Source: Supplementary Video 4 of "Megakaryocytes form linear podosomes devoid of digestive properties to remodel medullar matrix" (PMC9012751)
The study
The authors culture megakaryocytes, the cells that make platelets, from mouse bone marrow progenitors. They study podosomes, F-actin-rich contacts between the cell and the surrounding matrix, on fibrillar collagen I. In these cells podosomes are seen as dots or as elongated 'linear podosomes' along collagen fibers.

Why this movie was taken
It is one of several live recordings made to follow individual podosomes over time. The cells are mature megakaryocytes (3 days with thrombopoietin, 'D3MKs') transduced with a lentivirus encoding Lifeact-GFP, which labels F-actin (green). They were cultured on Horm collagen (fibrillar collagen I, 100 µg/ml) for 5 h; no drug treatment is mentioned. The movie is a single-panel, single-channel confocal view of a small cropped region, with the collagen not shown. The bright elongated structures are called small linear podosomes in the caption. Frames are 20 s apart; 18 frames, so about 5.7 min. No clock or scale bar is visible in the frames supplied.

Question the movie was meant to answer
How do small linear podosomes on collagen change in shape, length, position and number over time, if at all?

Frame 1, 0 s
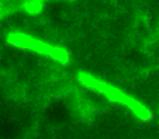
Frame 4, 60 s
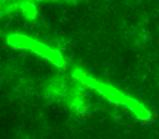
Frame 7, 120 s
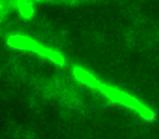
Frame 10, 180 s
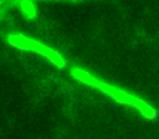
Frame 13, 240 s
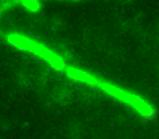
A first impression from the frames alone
Two linear podosomes join end to end into one rod that stays continuous to the end. Seen: two separate actin rods close their gap, touch at 280 s, are bridged at nearly full width by 300 s, and lose the step at the junction by 320-340 s. Linear podosomes are usually described as static shapes along fibres. Direct end-to-end joining would be one way for short ones to become long ones, instead of extension of a single core. Inference: actin assembly fills the gap on a shared fibre. Saturated signal and only 40 s of persistence leave tight apposition possible.

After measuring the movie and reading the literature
Two actin rods join on collagen: already published
In one pair of short actin-rich contacts in a platelet-forming cell, the gap between them fills and they look like one rod for the last minute of the movie, which is what the source paper already reports and prints in Figure 3a; whether the two units truly merge is untested.

What cannot be tested comes first. The movie has one saturated actin channel and only 60 s after full contact. It shows neither collagen nor ring proteins. It can show actin becoming continuous, but not two podosomes becoming one lasting unit.

The observation itself is right, in 1 of 1 pair. The gap falls from 16 pixels to zero. First contact is 220 s at low thresholds and 280 s at stricter ones, so the first reader's 280 s is fair for full contact. Seam signal rises from 0.30 of rod level to 0.99 at 280 s and 1.14 at 340 s. At 280 s the seam is still narrow; by 340 s its width is ordinary for the rod at three contours.

The outer ends stay nearly fixed until 260 s while the lower rod's inner end advances, which argues against sliding. Yet total rod area is unchanged, 1711 and 1713 pixels, and the upper rod shortens a little. Redistribution of actin fits as well as new assembly; the mechanism is untested. A second neck opens in the lower rod as the first gap closes, and another forms at its tip, so the rod is not uniform at the end.

Other movies support joining but speak against permanence. In Video 3, 2 of 2 seams close and both reopen. In Video 5, 1 of 2 gaps closes and later reopens at threshold 200, while the other stays open in all 104 frames at that threshold. Thus 3 of 3 joins followed longer reopened. These are two movies, so at most two cells, and Video 5 does not establish reopening at the same place. Video 6 shows a rod splitting into beads.

The main finding is in the source paper. This movie's caption names small linear podosome fusion. The text says most linear podosomes form by fusion of dot-like or small linear ones and that they can split again, citing Videos 3 to 6. Figure 3a prints this sequence. Figure 2 shows continuous cores in fixed cells by SIM, but not a fresh seam. A 2025 review by the same group repeats the model.

Conclusion: the observation is confirmed and not new. End-to-end filling with actin is supported; lasting fusion is not shown. The only residue is that joins may be reversible seams, which the paper covers in general as fission. Two-colour, unsaturated imaging of actin and vinculin across fresh joins, followed for 30 minutes, would decide.

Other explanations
1) Tight apposition, or reversible actin bridging, of units that keep their identity: about 45%, not excluded. For: 3 of 3 longer-followed joins reopened; clipped rods. Against: seam width and level become ordinary here; SIM of fixed cells shows linear podosomes as continuous cores with proteins alongside (Fig. 2b), though not at a fresh seam.
2) Rods sliding together, for example on a moving fibre: under 10%. Against: outer ends fixed within about 3 px to 260 s while one inner end advances. Not tested with a fibre marker; the paper does show traction on fibres in Video 8 and Fig. 5b.
3) Focus or display artefact: under 3%. Against: a second neck opens while the first closes; background flat.

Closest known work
Nearest: PMC9012751 (source, opened): same movie, event and interpretation; nothing is left as new in the assigned finding. PMC12364889 (2025 mini review, same group, opened passages): repeats alignment and fusion of dots into linear podosomes. PMC5765046 (opened passages): fission of podosome rosettes in Src-transformed fibroblasts, reported as myosin II dependent; different structure, opposite process. PMC10202956 (abstract only): podosome oscillations in immune cells; not linear podosomes. Left over after these: only the repeated reopening of joins in Videos 3 and 5, which the paper covers in general terms as fission.

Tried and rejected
Withdrawn: first contact 'a minute earlier' (threshold-dependent) and 'growth' as net gain (area unchanged). Rejected: repeated frames, brightness change and focus as the cause of closure; defocus as the cause of reopening in Video 3 (edge sharpness 52.6 with gaps, 50.5 without; background 55 in both). Component counts in Video 3 vary with threshold (8-12 debounced fusions, 7-11 fissions), so not used as event counts. Positive and negative check in Video 5: the same connectivity test finds one gap that closes and one that does not. The reader's premise that linear podosomes are usually static does not fit the source, which calls them dynamic though long-lived.

